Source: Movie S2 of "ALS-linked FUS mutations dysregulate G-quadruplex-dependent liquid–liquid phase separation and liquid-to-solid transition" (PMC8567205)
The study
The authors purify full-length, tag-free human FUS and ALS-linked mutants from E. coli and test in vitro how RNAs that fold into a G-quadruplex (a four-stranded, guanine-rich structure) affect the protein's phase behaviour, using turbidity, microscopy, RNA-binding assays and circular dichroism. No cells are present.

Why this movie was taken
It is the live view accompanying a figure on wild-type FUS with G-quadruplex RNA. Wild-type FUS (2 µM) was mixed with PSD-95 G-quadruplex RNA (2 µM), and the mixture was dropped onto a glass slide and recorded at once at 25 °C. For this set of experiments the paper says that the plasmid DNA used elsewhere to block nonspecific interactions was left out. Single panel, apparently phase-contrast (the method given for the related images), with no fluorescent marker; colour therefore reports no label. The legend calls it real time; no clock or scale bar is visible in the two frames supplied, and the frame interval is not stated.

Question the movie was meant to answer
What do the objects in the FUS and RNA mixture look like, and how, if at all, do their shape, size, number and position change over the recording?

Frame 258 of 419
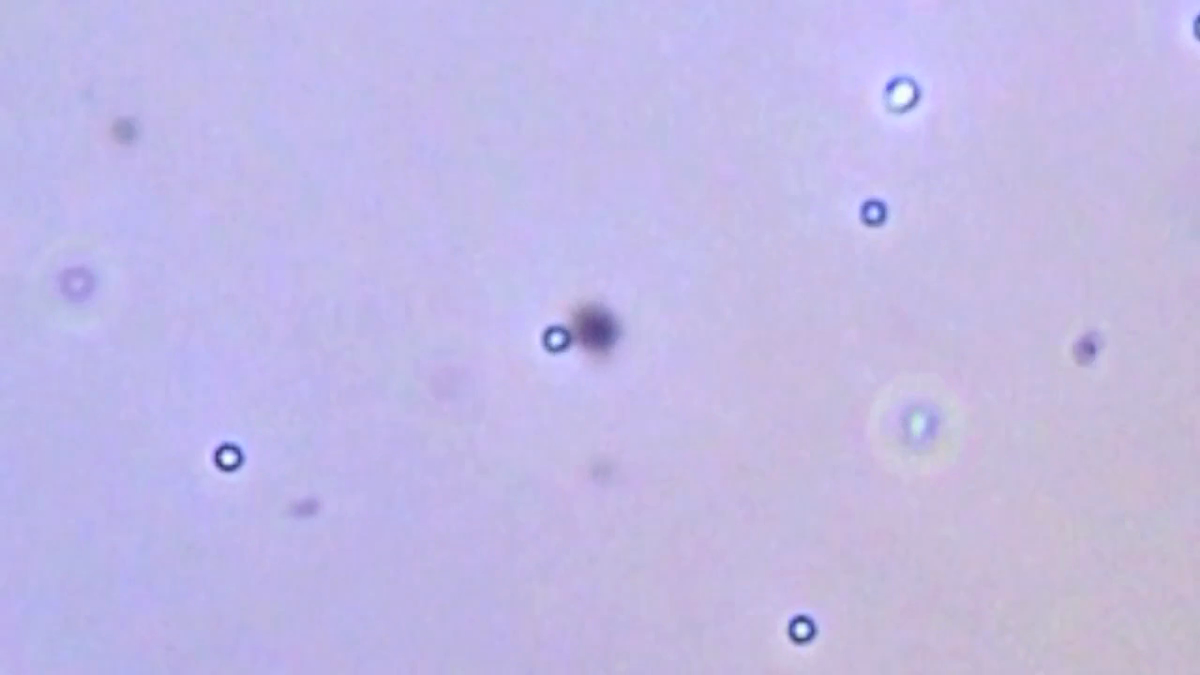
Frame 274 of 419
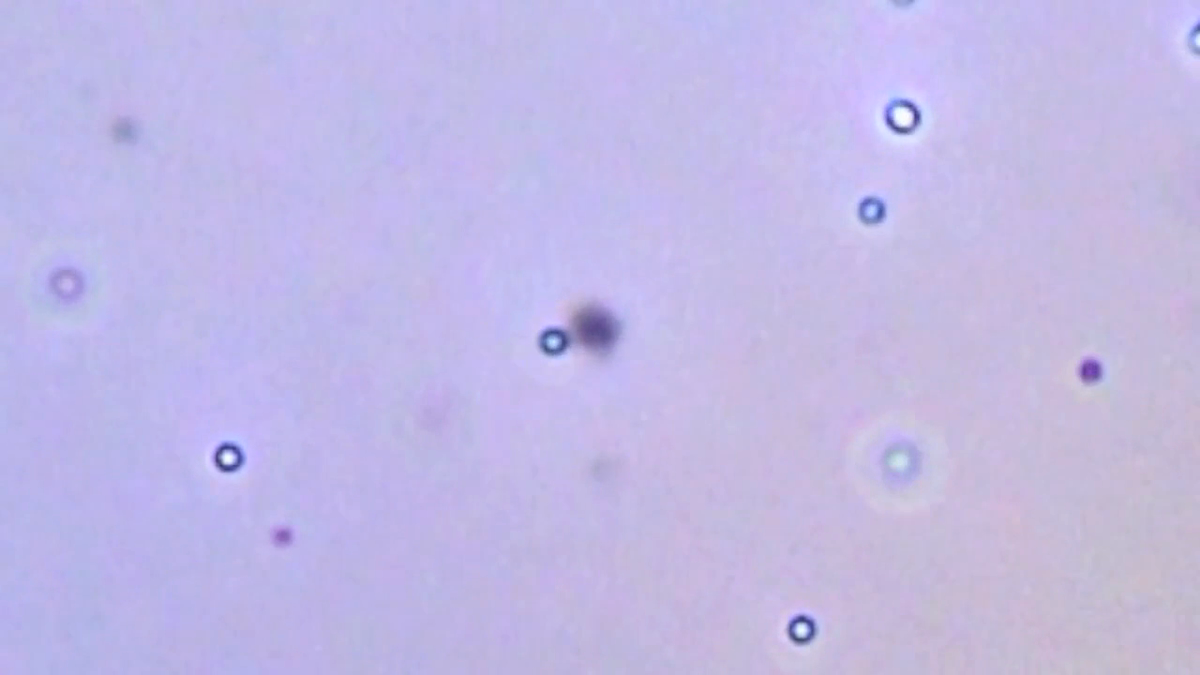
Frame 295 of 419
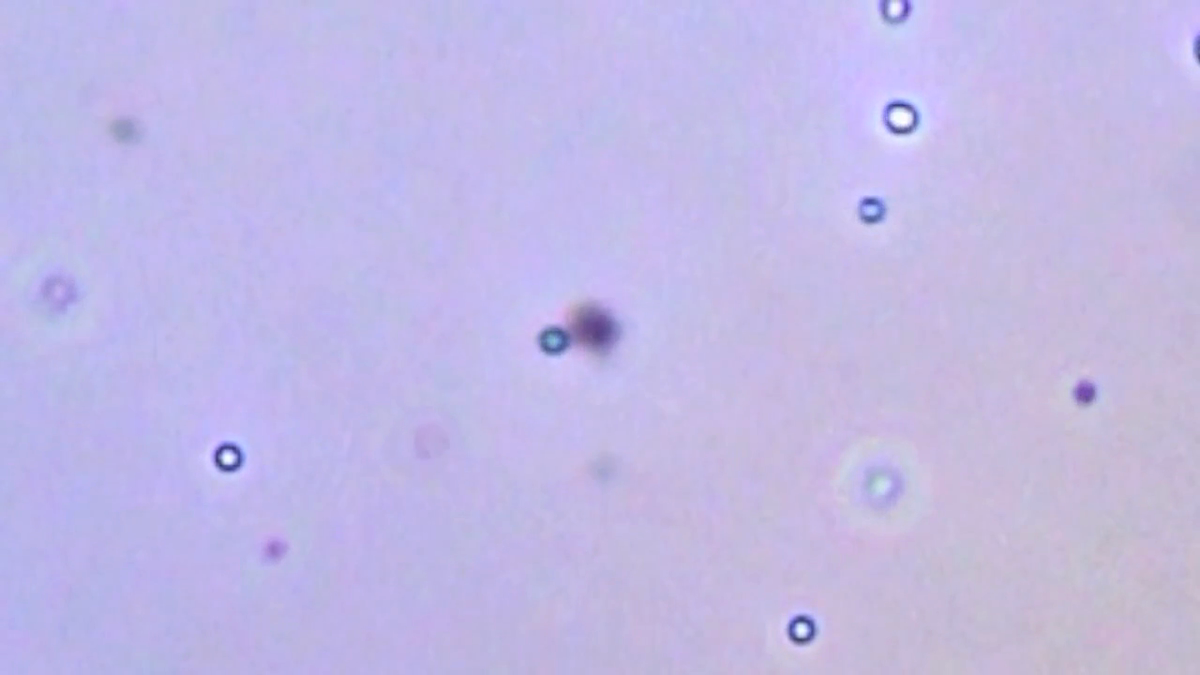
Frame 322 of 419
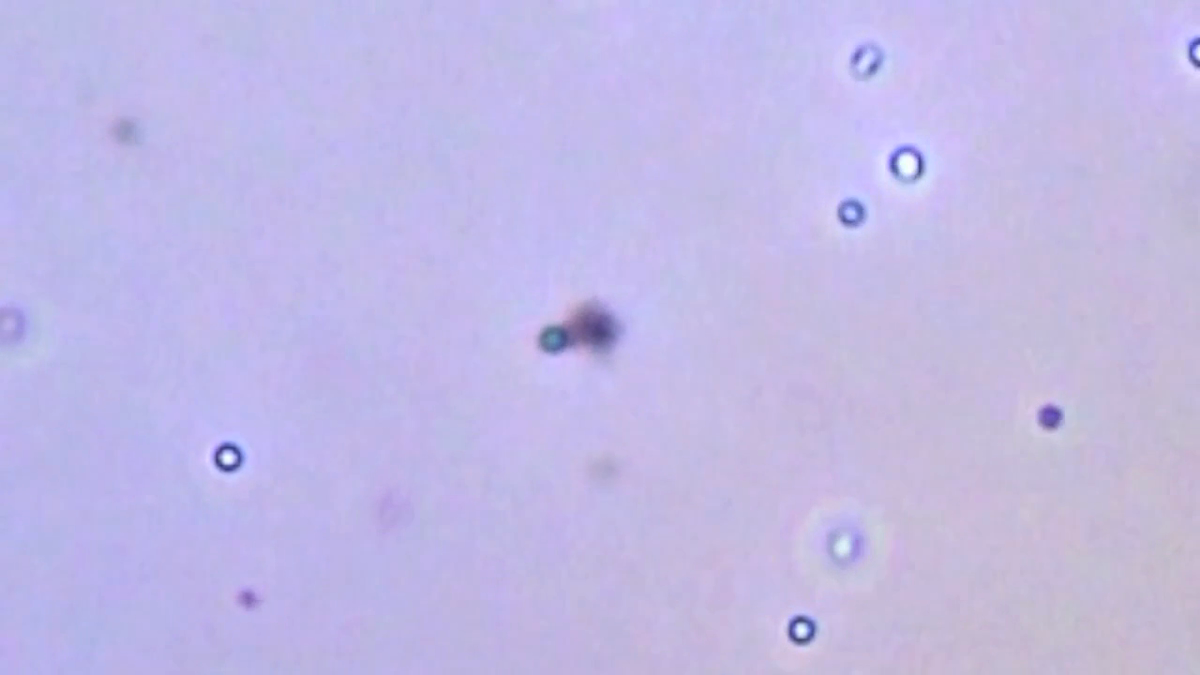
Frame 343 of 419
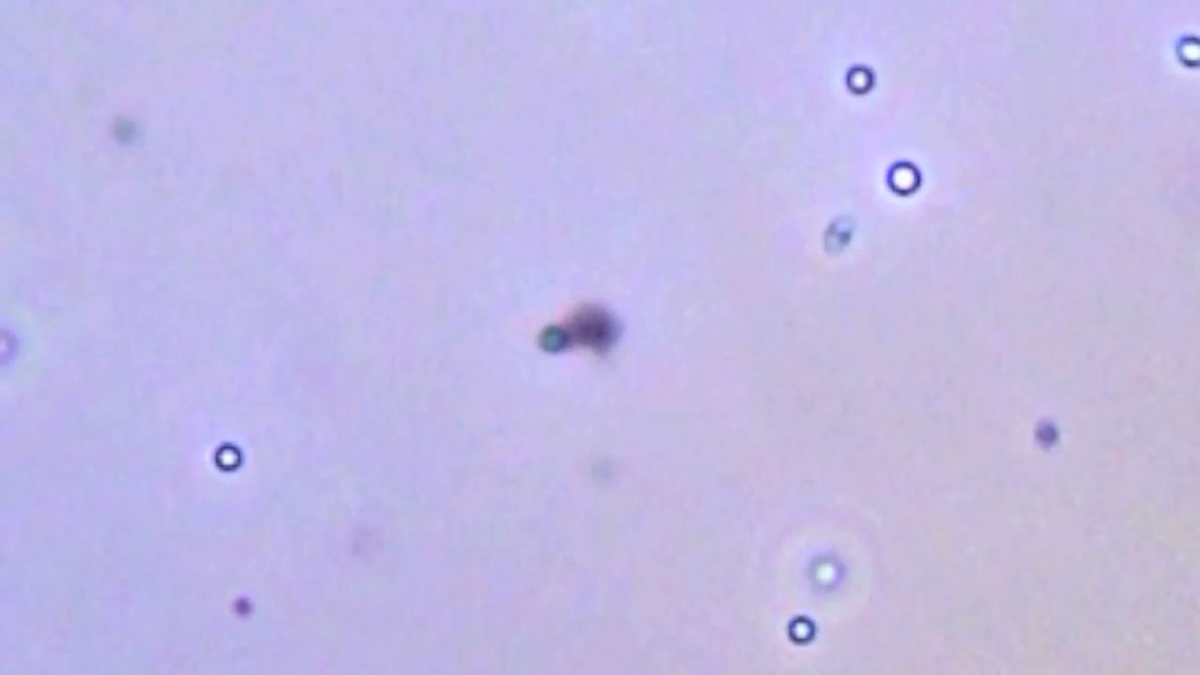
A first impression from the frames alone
A droplet-like body stops against an aggregate, loses its lens-like centre and becomes a permanent unrounded lobe. Seen: the ring is still bright-centred at 258, is stationary by about 274, is darker than buffer at 295, and shares a dark neck with the central body by 343. From then to 419 the pair keeps a lobed outline. The kymograph shows two rim lines with a bright gap converging into one dark band near frame 270, and the band never reopens. Other rings stay bright over the same frames, so a field-wide focus shift does not explain it. Established: two freely flowing droplets of this size should relax toward one sphere. Inference: the droplet hardened onto, or was absorbed by, a solid or gel-like aggregate. Wetting of the glass or pinning could also block rounding.

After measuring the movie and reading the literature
Droplet docks on a clump and goes dark
A bright-centred protein–RNA droplet settles beside a dark protein clump, loses its bright centre and becomes a side lobe that does not round up before the movie ends; the paper already reports this very event in a figure and in the movie legend.

First, the limits: whether the lobe is solid, touches the clump in depth, or was triggered by it cannot be tested from unlabelled two-dimensional images. The event itself is real, and the source paper reports it.

When FUS meets G-quadruplex RNA without blocking DNA, it forms round droplets that look like dark rings with bright centres. Here one ring slides round a fixed dark clump and rests by about frame 270-276. Its centre falls from about 224 grey levels to 126, background near 206, with the half-change at frame 289. The lighter gap beside the clump fills in parallel, from 156 to about 109. The joined body keeps an eccentricity of about 0.8; its notch partly fills (solidity 0.86 to 0.94) but it never rounds. Fixed features hold steady, so a field-wide focus shift is excluded. Only about 52 distinct exposures exist, which limits timing.

The movie legend says the droplet collided with FUS aggregates to yield a larger aggregate. The text repeats this, and Fig. 6C appears to show this pair. The authors' evidence for solidity is hexanediol resistance in separate samples. Simulations also predict unrounded bodies when hardening outruns fusion.

Across three movies I followed seven stationary rings; six dimmed. Four had a visible neighbour. Two did not: ring L in this movie, still incomplete at the end, and a separate ring in Movie S3. A larger S3 ring kept its bright centre for about 200 frames beside a darkened neighbour. So contact with an aggregate may be neither necessary nor quickly sufficient, although two solitary cases, one incomplete, are thin evidence. The first reader's use of the other rings as steady controls fails after about frame 384.

Could bare glass be the trigger, with the droplets spreading? The evidence is mixed. Ring L widens by 18-27% at every threshold, which artificial blur does not reproduce at the higher ones. But most of the S3 ring's apparent 45% growth disappears at a stricter threshold, so it is largely blur. The docked pair grows only 6%. Ring B stays still and bright all movie, and ring L waited more than 200 frames, so resting on glass is not sufficient.

I favour collapse to a solid or gel-like state (about 65%) over spreading alone (about 20%). The observation is confirmed, its interpretation partly supported. Nothing central is new: what remains is a time course and an untested question about the trigger.

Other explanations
1) Flattening and pinning on glass without hardening. For: ring L widens 22% at threshold 45, where artificial blur of a bright ring gives no widening (641 to 572-652 px), and S1 widens strongly (2705 to 5575 px at threshold 45, although this includes merging with the roughly 860 px dark patch). Against: the S3 separate ring's apparent +45% (about 705 to 1050 px) mostly disappears at threshold 45 (589 to 659 and back to 586), so that part is largely blur; the S2 docked pair grows only 6%; ring B is stationary and bright all movie and ring L was stationary and bright for more than 200 frames before changing; aggregates resist hexanediol in separate samples. About 20%.
2) Ring moves out of focus in z. For: free particles change appearance with height, and later stages of the S3 ring are visibly blurred. Against: in S2 the ring is laterally stationary, darkens steadily, acquires a neck and never reverts while neighbours stay in focus. About 10%.
3) Projection only, ring and body at different heights. For: the body is defocused and a lighter gap separates them at 258-270. Against: the ring tracks round the body, halts, and a bridge fills in. About 4%; contact is not proven.
4) Dirt on the optics. Against: the ring slides round the body and joins it. About 1%.

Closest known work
PMC8567205 (source, opened): same event, same movie, same conclusion. Left over as new: only a grey-level and shape time course, and the note that two rings dim without a visible neighbour. PMC8924231 (opened), nearest other paper opened: simulations where maturation faster than coalescence leaves aspherical arrested bodies; same principle, no FUS-G4 experiment or optical change. PMC11024109 (opened): FUS WT and R495X droplets give irreversible, sometimes nonspherical bodies at the chamber bottom, over 24-48 h rather than seconds. PMC9309350 (opened): authors' review restating the droplet-to-aggregate step. PMC11288893 (not opened, abstract): FUS droplet surfaces drive maturation over days to months and RNA binding prevents it. PMC4660210 (not opened, abstract): mutation-driven irreversible FUS hydrogels.

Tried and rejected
Field-wide focus or exposure shift: rejected with ring B, fixed spots and upper-right rings. S1 exposure drift: the local background in the crop fell from 208 to 174, but far-field background stayed at 196-198, so it is local to the growing object. Footprint growth of about 45% in the S3 separate ring: not kept, because it depends on a low threshold. 'Other rings stay bright' as a control after frame 384: rejected because ring L darkens. Ring B's change at 366-384: an out-of-focus particle passing over it. Frame-by-frame kinetics: rejected because exposures repeat for about 8 frames. A check used wrong crops and a check ran out of memory. Two searches for collapse on contact or glass found no closer match.

